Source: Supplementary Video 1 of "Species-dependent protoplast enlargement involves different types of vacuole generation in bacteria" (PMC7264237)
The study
The authors grow wall-less bacterial cells to a very large size in a penicillin-containing medium, so that substances can be microinjected into them. They compare the vacuoles and membrane properties of Enterococcus faecalis (Gram-positive) protoplasts and Lelliottia amnigena (Gram-negative) spheroplasts.

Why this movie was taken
It shows a microinjection trial on E. faecalis protoplasts incubated for 96 h in Difco Marine Broth with penicillin G. These cells were already known to form vacuoles in the cytoplasm. A needle (0.5 µm pore), entering from the right, delivers blue fluorescent protein (BFP) solution; no holding pipette is used. Single panel, differential interference contrast; there is no fluorescence channel, so BFP itself is not seen here. A second protoplast lies at upper left. Scale bar 50 µm. No clock is printed, and the frame interval is not stated.

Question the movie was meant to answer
Can these enlarged protoplasts be microinjected, and how do the cell, its membrane and its vacuoles respond to the needle and solution?

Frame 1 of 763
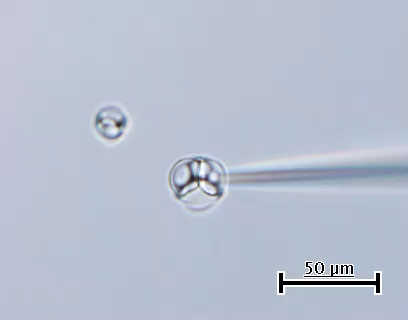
This Enterococcus faecalis protoplast is a single bacterium that has kept making membrane and cytoplasm without a wall to shape or divide it. Normally the species is a coccus about 1 µm across, with crosslinked peptidoglycan resisting turgor. In this method, as described elsewhere, lysozyme first digests the wall [PMC6946640], and penicillin G then blocks the transpeptidases that would crosslink a new one. After 96 h probably only the plasma membrane bounds the cell, and survival depends on the medium balancing its osmotic pressure. Against the scale bar, the target cell is about 28 µm wide and its neighbour about 17 µm.

Large, clear vacuoles fill most of the target. At least three press together and meet at a Y-shaped junction, much like bubbles in foam, which suggests fluid-filled compartments under tension. The cytoplasm is probably confined to the thin partitions, the denser corners and a rim beneath the plasma membrane. The lowest vacuole bulges at the cell margin, where little cytoplasm seems to cover it.

The experiment asks whether this membrane can be pierced and reseal, and whether injected fluid enters the cytoplasm or a vacuole. The needle tip lies at the cell's edge, but the outline is round and undented, so penetration cannot be confirmed. Both cells appear intact, and the untouched neighbour serves as an informal control.

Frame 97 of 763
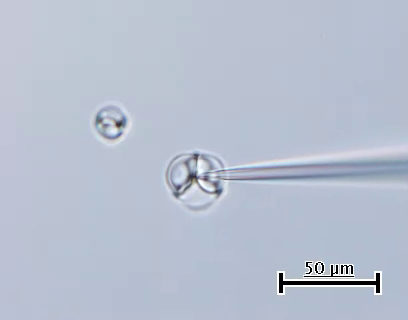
The protoplast is already coupled to the needle, and it yields without bursting. The tip first sharpens as it is lowered toward the cell's focal plane, while the cell barely moves, and it appears to reach about 11 µm inside the outline, across the vacuole on its side and close to the Y-junction. At the end of the interval the needle slides about 2 µm sideways, away from the lowest vacuole. The cell follows by nearly 1 µm and also shifts about 0.5 µm away from the needle, while the neighbour stays fixed, so this is real movement rather than refocusing.

The Y-junction is displaced slightly more than the margins, by about 1.4 µm, so the partitions near the tip bend a little. The vacuoles nevertheless stay separate and travel mostly with the cell, as a soft body of fluid compartments would. With no holding pipette, much of the load simply displaces the cell.

Penetration is still unproven, because the tip could be inside, pressing in a membrane pocket, or resting on top and dragging by friction. The outline is perhaps marginally broader, which slight flattening would explain as well as injected fluid. No vacuole collapses, so any puncture must be well sealed around the glass.

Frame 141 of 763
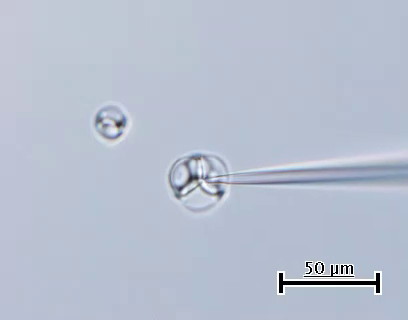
The protoplast keeps following the needle, in two steps. It first rests, then moves about 1 µm toward the needle side as the tip sharpens, which fits a firmer grip or a slight backing off of the glass. The needle then slides about 2 µm sideways toward the lowest vacuole, and the cell follows by a little less than 1 µm while its neighbour stays put. The Y-junction travels farther than the margins, roughly 2 µm in each direction, so the lowest vacuole becomes about 1 µm shallower.

The tip is therefore probably coupled to the partitions where the vacuoles meet, and their flexible membranes bend or slide as it moves. The cell has now been drawn both ways across its width, which a one-sided push does not explain. Membrane sticking to the glass or friction from a tip resting on top could produce this as well as a tip inside, so entry is not proven.

The cell's width is essentially unchanged and the three vacuoles remain distinct, giving no sign of appreciable fluid delivery, leakage or vacuole fusion. The brighter partitions may only reflect a change in their tilt or focus.

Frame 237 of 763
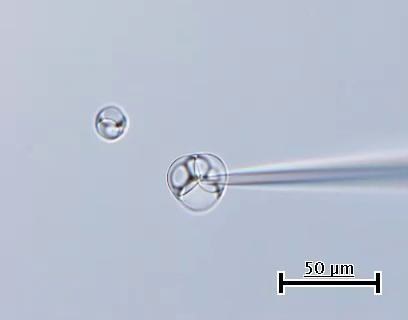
The protoplast is holding its volume and internal organisation with the needle in place, so there is still no sign of appreciable filling, leakage or rupture. Its width stays near 31 µm, the Y-junction remains close to the tip, and the lowest vacuole keeps its depth.

The sharper membranes come mainly from refocusing, because the untouched neighbour sharpens too. This exposes a lobed outline: the vacuoles bulge outward, with shallow notches where the partitions meet the surface at either side of the lowest vacuole. Tension in those partitions probably pulls the wall-less envelope inward while vacuole contents push it out, as in a bubble cluster. Whether the needle accentuates the lobes is unclear, since earlier focus may have hidden them.

As the cell margin sharpens, the needle's tip softens, suggesting that it lies above or below the plane of that margin. That weakens the earlier case for entry: the tip could still be pressing on the membrane from outside.

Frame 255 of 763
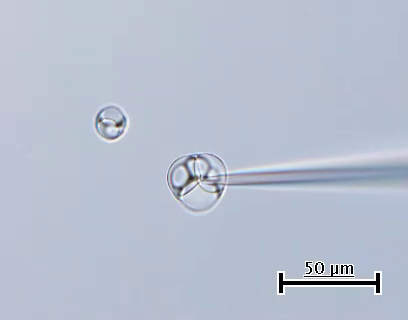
The protoplast is in mechanical balance with the needle, and nothing in it visibly changes. The outline, the notches at the partitions, the Y-junction and all three vacuoles stay in place, and the neighbour is equally steady. The needle's shaft drifts very slightly while its tip stays by the junction, and no movement reaches the cell.

The stillness suggests that the membranes have already settled around the load, with no visible creep, swelling or shrinkage. It cannot exclude a tiny delivery: if the cell is roughly spherical and 31 µm wide, it holds about 15 pL, so a few tenths of a picolitre would widen it by only about 0.2 µm, near the limit of what can be measured here. Either little or no BFP solution is flowing, or any inflow is too small to see. A tip inside the cell and a tip pressing on intact membrane would look alike, so entry remains unresolved.

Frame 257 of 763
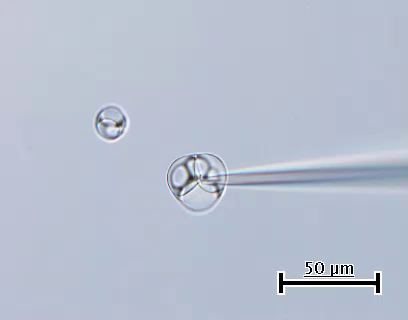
The protoplast does not visibly change over these two frames. Its lobed outline, the Y-junction beside the needle tip and all three vacuoles stay where they were, and the untouched neighbour is just as steady. The slight difference along the needle's shaft does not carry through to its tip or to the cell, so it gives no evidence of a new push or of BFP solution flowing.

So short an interval adds little: it rules out a sudden burst, vacuole collapse or abrupt filling at this moment, but slow inflow or leakage would not have had time to show. The membranes remain in balance with the needle's load, and whether the tip is inside the cell or pressing on it from outside is still open.

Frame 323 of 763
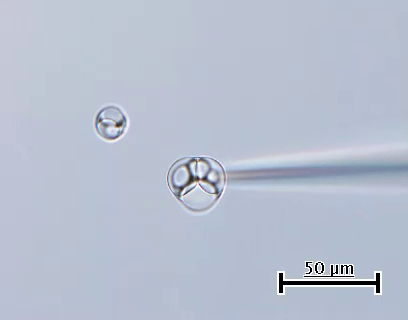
The protoplast is relaxing as the needle's load eases, and its internal architecture survives. The needle blurs and its tip disappears from beside the Y-junction while the neighbour stays equally sharp, so the glass has probably been raised rather than the cells refocused. As this happens, the upper margin draws in, leaving the outline about 1.5 µm shorter and slightly narrower. The cell also shifts about 1 µm away from the needle, then mostly returns, suggesting that some contact persisted.

The smaller outline fits a flattened cell becoming taller once pressed less, which favours a tip that was pushing from above. Slight leakage could also shrink it, but no vacuole collapses or merges. The notches remain and the upper one is clearer, so the lobed form probably reflects tension in the vacuole partitions rather than needle pressure. Nothing indicates appreciable filling, and a raised tip could still be attached to, or inside, the cell.

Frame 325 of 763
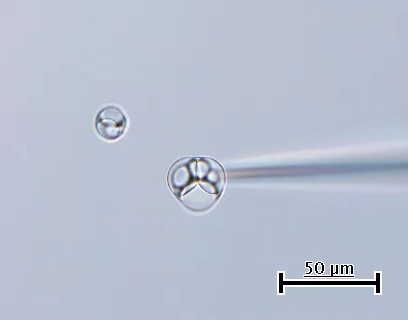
The protoplast no longer visibly follows the needle, which suggests that the glass and the cell's membranes are now only loosely coupled, if at all. The out-of-focus shaft shifts sideways by roughly 1 µm, away from the lowest vacuole, yet the outline, its notches and the Y-junction stay where they were. Earlier, the junction stayed with the tip as the needle moved, so its stillness now favours a tip that has been lifted clear. However, the tip itself cannot be seen, and a slack membrane strand or a short lag could hide a remaining attachment.

The cell also keeps the slightly smaller outline it took on when the load eased, and all three vacuoles remain distinct. Over two frames this excludes only abrupt collapse or filling; slow leakage or resealing of a puncture would not show. Whether the membrane was ever pierced, or any BFP solution delivered, is still open.

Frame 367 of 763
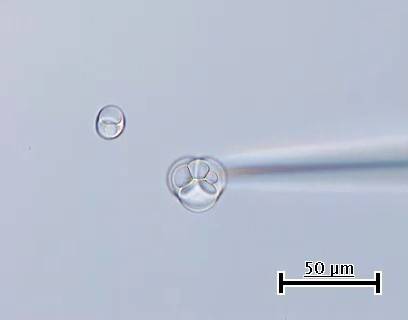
The protoplast appears to be resting stably, and a shift of focus now reveals more of its internal architecture. The untouched neighbour changes appearance in step, mostly in the later part of the interval, so neither the sharper vacuole membranes nor the softer cell edges are a response to the needle. The needle becomes slightly more blurred, suggesting that the focal plane is moving away from it.

My earlier count of three vacuoles was too low: at least four are visible, including an upper one about 11 µm wide and a small one about 6 µm wide on the needle side. They were probably hidden rather than newly formed, since their blurred outlines were already present. Their membranes meet at several three-way junctions, strengthening the foam comparison. The space around the small vacuole is probably cytoplasm, so the cytoplasm is not everywhere a thin film.

The overall outline stays about the same size and no vacuole collapses, giving no sign of major leakage or filling. Penetration and BFP delivery remain unproven.

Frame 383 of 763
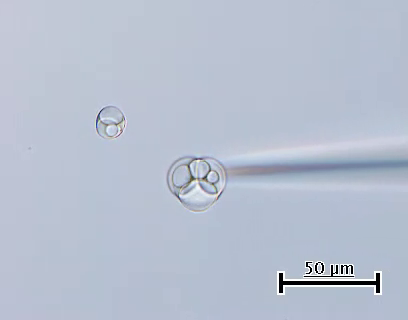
The protoplast appears to stay at rest, with its vacuoles intact, while continued refocusing reveals how they are packed. The upper vacuole and the small one on the needle side gain crisp, rounder outlines, mostly in the second half of the interval. The untouched neighbour's lower vacuole, also about 6 µm wide, sharpens into a circle at the same time, so this is better explained by a new optical section than by rounding after the needle's load eased.

In this plane the vacuoles look less like tightly pressed foam cells. Darker wedges separate their curved walls where they meet, probably cytoplasm filling the corners, and the small vacuole's roundness suggests it is only lightly squeezed. The lens-shaped areas above the lowest vacuole are probably overlaps between vacuoles at different depths, not extra compartments.

The target stays about 30 µm wide, and no vacuole merges or collapses. Vacuoles in the untouched neighbour also show that puncture is not needed to make them. Whether any BFP solution entered remains unresolved.

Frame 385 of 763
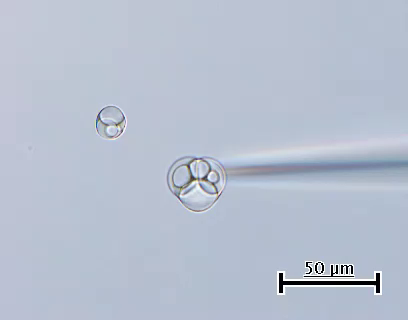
The protoplast shows no active change over these two frames; a small further shift of focus makes the oval vacuole on the side away from the needle stand out more crisply, about 9 by 12 µm. The neighbour's round vacuole and outer margin change contrast in step, so this is a new optical section rather than swelling or a response to injection.

The oval is clearly smaller than the lobe around it, and the upright arm of the Y-junction still runs across the upper vacuole. That suggests two layers: three large compartments that meet at the Y, and at least three smaller vacuoles (oval, upper and small round) lying above or below them. If so, my count of at least four was too low, and six or more is likely, although the oval could instead be one level of the large vacuole beside it.

The outline, notches and width of about 30 µm hold, so nothing here indicates filling or leakage.

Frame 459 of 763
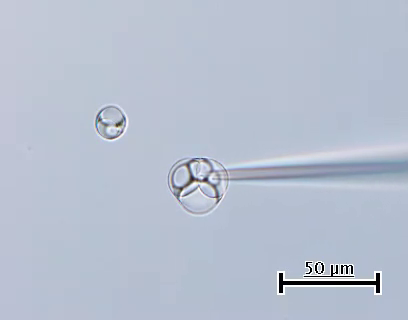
The protoplast is being loaded by the needle again, and this time it begins to turn. An early refocus, shared by the neighbour, darkens the cytoplasmic wedges between the vacuoles and also makes the Y-junction seem to sit lower. After that the neighbour holds steady while the needle gradually sharpens and edges about 1 µm sideways toward the lowest vacuole, so the glass is being lowered and slid. The cell barely reacts until the end, when the needle's end overlies the small round vacuole.

The outline then broadens by up to about 1 µm, mainly on the needle side. The notch on that side moves about 1 µm along the margin toward the lowest vacuole, the Y-junction and lower margin move together by about 0.5 µm, and the far side stays put. The lowest vacuole therefore keeps its depth. A force applied off-centre to a cell held elsewhere would do this.

The broadening reverses the narrowing seen when the load eased, which supports elastic flattening from above, although slight inflow is not excluded. The delayed response also suggests that the tip had indeed been clear of the cell.

The small vacuole's outline is obscured where the needle crosses it, so its piercing cannot be judged. The larger vacuoles remain separate, with no visible leakage. Renewed contact is likely, but entry and BFP delivery remain unproven.

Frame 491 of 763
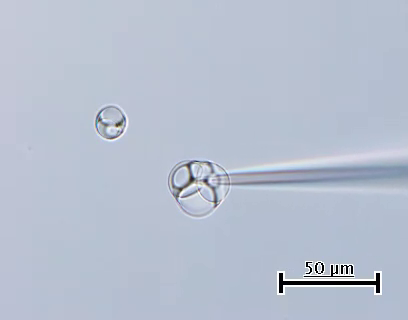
The protoplast is turning under the needle. As the glass slides about 2 µm sideways toward the lowest vacuole, mostly in the second half of the interval, the parts nearest to it are carried along while the far side hardly moves: the needle-side notch travels about 2.3 µm, the small round vacuole about 1.5 µm and the lower margin about 1.3 µm, but the far notch and the oval vacuole half a micrometre or less. The neighbour stays still.

This pattern fits a cell that is held, perhaps by light adhesion to the dish, on the side away from the needle and is swung by a few degrees around it. It is not a purely rigid swing, because the needle-side notch outruns the rest, so the cell is also rolling out of the plane or shearing inside. The lens-shaped overlap on the needle side broadens, as expected if the large compartment there is being brought across the lowest vacuole. The Y-junction moves about 1 µm with the lower margin, so the lowest vacuole does not appreciably deepen.

The outline stays about 31 µm wide and no vacuole collapses or merges, so appreciable filling or leakage is not evident. Sideways dragging could come from a tip inside the cell, adhesion, or friction on an intact, indented membrane, so entry and BFP delivery remain unproven.

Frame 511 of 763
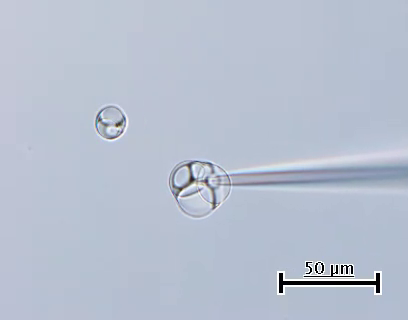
The protoplast keeps turning slowly while the needle is nearly still. The needle-side notch creeps a further 0.9 µm or so round the margin toward the lowest vacuole, and the far notch and oval hardly move. The outline as a whole also shifts about 0.5–0.7 µm toward the needle side at nearly constant width, with the neighbour fixed, so this is movement rather than swelling. The needle itself shifts by only about 0.3 µm, so part of the creep is probably delayed relaxation after the previous sideways drag.

The partition running from beside the tip to the notch by the lowest vacuole straightens and stands more upright. Its inner end stays by the tip, and it is the outer end, at the notch, that travels. The change is faster in the first half of the interval and continues more slowly in the second, as expected of a soft body settling against viscous drag.

The small round vacuole's outline is easier to trace beneath the needle, suggesting that it was not burst, although a slight focus change could help reveal it. No compartment merges or empties; entry and BFP delivery remain unproven.

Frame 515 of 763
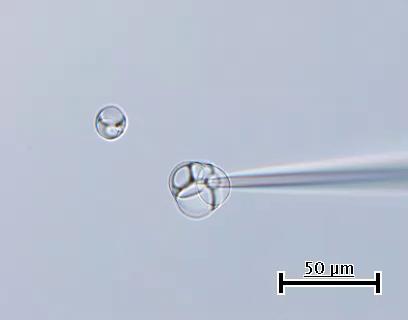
The protoplast is still coupled to the needle. As the glass slides about 1 µm sideways toward the lowest vacuole, the parts beside it follow by about 0.75 µm, the lower margin by about 0.5 µm and the far side by only about 0.25 µm, while the neighbour stays fixed. The needle starts moving first, and most of the cell's displacement comes in the later part of the interval, so the cell is being dragged rather than drifting by itself. The graded movement is again a small turn about the far side, which advances by one to a few degrees in this brief step. The shortfall relative to the needle suggests slip at the contact or shear absorbed inside.

The Y-junction lags the parts beside the needle by only a fraction of a micrometre, too little to claim a rearrangement of the vacuoles. For so small a movement, the vacuole packing probably behaves as a soft, nearly intact body.

The cell's width is unchanged and no vacuole fills, empties or merges. Grip by an inserted tip and friction on intact membrane both remain possible.

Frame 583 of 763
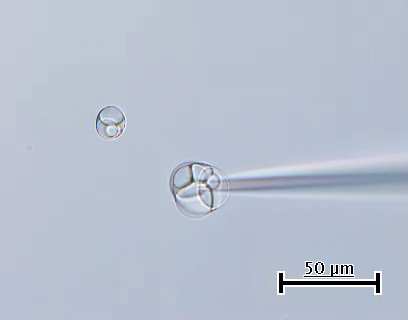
The protoplast finishes turning and keeps its vacuole packing, while its coupling to the needle weakens without being lost. A refocus midway changes the neighbour in step, while the needle's end blurs out of view. The needle keeps blurring gradually after most of the neighbour's change, so the glass was probably raised too. The shaft moves about 1.4 µm farther toward the lowest vacuole, and the parts beside it follow by only about 0.5–0.9 µm, a smaller share than before.

The needle-side notch now sits nearer the lowest vacuole than it did when this contact began, and the partition leading to it stands upright, while the oval vacuole on the far side has stayed almost where it was. The turn has therefore brought the large needle-side compartment, about 16 µm across, into broad overlap with the lowest vacuole. That compartment was already visible as a lobe, so it need not have filled.

The small vacuole under the needle now has a complete, crisp circular outline, so it was evidently not burst or lastingly collapsed; a tiny puncture that resealed would look the same. The oval can be followed throughout as the same compartment. The rim outside it narrows and the dark wedges thin to fine partitions in both cells, so focus explains much of that change and wedge thickness is a poor guide to the amount of cytoplasm. Nothing shows BFP delivery.

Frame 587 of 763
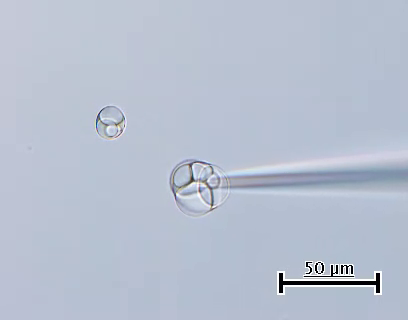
The protoplast is still mechanically coupled to the needle. As the glass slides about 1–1.5 µm sideways, away from the lowest vacuole, the whole cell moves roughly 1 µm the same way while its neighbour stays fixed. Both are moving from the start of the interval, so little slack or lag is evident, and contact can persist even when the tip is too blurred to see.

The Y-junction, the small round vacuole and the partitions travel broadly with the outer margin, and the cell stays about 30–31 µm wide. The packed vacuoles thus move as a soft but nearly intact body. The far side now moves too, so this is mostly translation, and the earlier turn does not unwind: the needle-side notch keeps its place on the margin. Following the glass both ways favours adhesion, friction or a gripped tip over one-sided pushing, but does not show penetration. No vacuole visibly fills, empties or merges, so BFP delivery remains unproven.

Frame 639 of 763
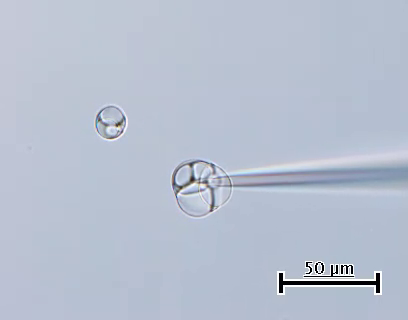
The protoplast is being engaged by the needle again, and it responds late and as a soft, coherent body. For most of the interval its partitions darken and its margin sharpens while its position holds. The neighbour's partition thickens in step, so this is mainly refocusing, not cytoplasm accumulating at the corners, and partition thickness remains a poor measure of cytoplasm here.

Near the end the glass sharpens and can be traced over the small round vacuole, so it has probably been lowered. At that point the margin next to the needle moves outward by about 1–1.3 µm and the opposite margin follows by slightly less, while the neighbour stays fixed. The Y-junction lags, so the partitions again absorb some shear. Renewed adhesion, friction or a gripped tip could draw the cell this way.

The width stays near 31 µm and the large vacuoles remain separate, giving no sign of filling or leakage. The small vacuole is too obscured to judge, and entry and BFP delivery remain unproven.

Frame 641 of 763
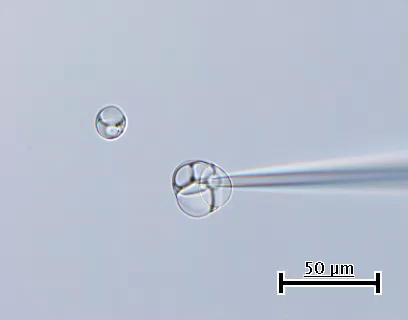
The protoplast is holding steady under the renewed contact, with no clear movement or change in size. Its outline, still about 31 µm wide, stays in place apart from an apparent shift of a few tenths of a micrometre, too small to count as a response. The Y-junction, both notches and the upright partition below the needle also keep their positions, and the neighbour is unchanged. The step toward the needle side has therefore neither continued nor sprung back, as expected if the membranes and the load have reached a temporary balance.

The slightly paler partition beside the needle's end and the brighter area over the small round vacuole are not evidence of puncture or of BFP solution entering, because the whole image, including empty medium, is re-rendered at this moment. The large vacuoles remain separate, which excludes only abrupt rupture, fusion or filling over so short an interval.

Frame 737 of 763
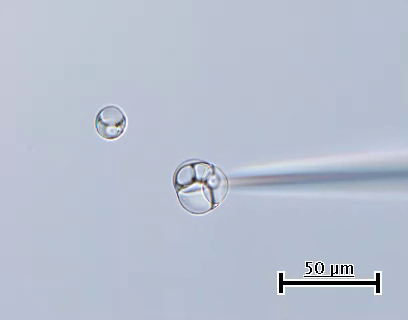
The protoplast is pulled toward the needle, then rounds back up as the load eases, behaving like a soft elastic body. After a pause, the whole cell moves about 3 µm toward the needle side with the tip, while its neighbour stays fixed. The partition junctions partly lag behind the outer margin, so the membranes shear before resettling.

The cell then returns almost to its starting position. This return begins while the needle is still sharp and continues as it blurs, so recoil from a light attachment to the dish or a reverse push could explain it. Blurring of the glass alone, with the neighbour unchanged, suggests that it was raised. The outline narrows from about 31 to 29 µm, this time without the refocusing that complicated earlier comparisons.

The small round vacuole reappears and no large vacuole collapses, favouring elastic recovery from flattening, although slight leakage is possible. The cell is now near its starting width, so no lasting swelling supports substantial BFP delivery; entry remains unproven.

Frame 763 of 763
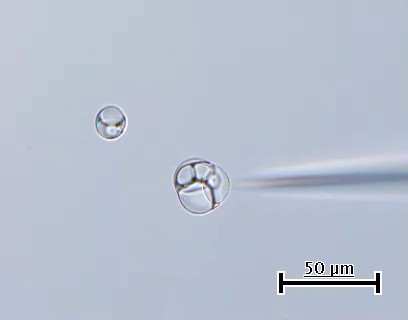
The protoplast is released by the needle and survives with its vacuole packing intact. The blurred glass draws back several micrometres, mostly in the second half of the interval, while the cell shifts only about 0.5 µm after it and its neighbour stays fixed. Whatever gripped the cell during the earlier drags has therefore largely let go. The small shift could come from a weak membrane tether or fluid drawn along by the glass, but no strand is visible.

The margin facing the needle may bulge outward very slightly, but the width stays near 29 µm, close to the starting value. The Y-junction, notches and small round vacuole persist, and nothing collapses or merges. The wall-less envelope thus tolerated repeated loading and withdrawal. If it was pierced, it probably resealed quickly, since a lasting hole should cause leakage or osmotic collapse; intact membrane that was only indented would look the same. A small delivery of BFP solution remains possible, but confirming it would need fluorescence imaging.

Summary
An *E. faecalis* protoplast lives without a peptidoglycan wall. Plasma membrane and osmotic balance hold it together, and most of its volume is clear vacuoles packed like foam, with partitions meeting at junctions. No clock is given, so times are frame numbers.

By frame 97 the needle was coupled to the cell, which followed its sideways slides in both directions (89–97, 131–141), broadened by roughly 2 µm and then stayed steady (237–257). When the needle was raised (by 323) the cell narrowed slightly, and refocusing (367–385) exposed smaller vacuoles, probably six or more compartments in all. Renewed contact turned the cell, mostly between 445 and 515: the notch on the needle side swept nearly 6 µm along the margin by 583, whereas the oval vacuole on the far side moved about 0.5 µm. The cell followed the needle back (587), was loaded again (639–641), was pulled about 3 µm and recoiled (by 737), and was released by 763. It ended near its starting width of 28–29 µm, with no visible rupture or fusion and its neighbour undisturbed.

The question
The movie answers partly. It shows that the protoplast tolerates needle contact: membrane and vacuoles deform, follow the glass and largely recover their size without bursting or merging (97, 141, 459–515, 737, 763). The cell's orientation does not recover (385 versus 583 and 763).

The movie does not show that injection succeeded. The tip overlies the vacuoles at 257, but a tip inside, on top or in a membrane pocket would look alike. No lasting swelling or clear filling of a vacuole appears, and BFP cannot be seen. In one of the study's other recordings, a vacuole beside the needle in an *L. amnigena* cell widens visibly, from about 14 to 19 µm; nothing comparable happens here. Piercing with rapid resealing and a small delivery remain possible, so the movie also cannot show which compartment received solution.

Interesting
1. The cell stays turned after release (583, 763). The needle's sideways drag probably applied torque to a cell held lightly on its far side. The turn is fairly certain but not rigid: a best-fit rotation is only about 10°, while the needle-side notch moved about 30° round the outline, so rolling out of the plane or internal shear must contribute. In a further recording, apparently of the same cell, renewed needle contact swings this notch both ways, again without visible rupture. Membrane dye, surface beads and z-stacks during contact, with coated and uncoated needles, would separate rolling from internal flow and adhesion from insertion.

2. Notches form where vacuole partitions meet the envelope (257, 385), suggesting that partition tension pulls on the plasma membrane. I am moderately confident; simple crowding of vacuoles could also do it. Junction angles from 3D membrane imaging, osmotic shifts and micropipette aspiration would test this.

3. A compartment about 16 µm wide beside the needle overlaps the lowest vacuole broadly at 583 and 763. Turning and rolling probably brought a pre-existing vacuole into view, since the lobe and a narrower overlap existed at 385 and the overlap widened in step with the turn (445–515). Local filling is less likely but possible. Confocal volume measurements with fluorescent BFP, compared with needle contact without injection pressure, would decide.

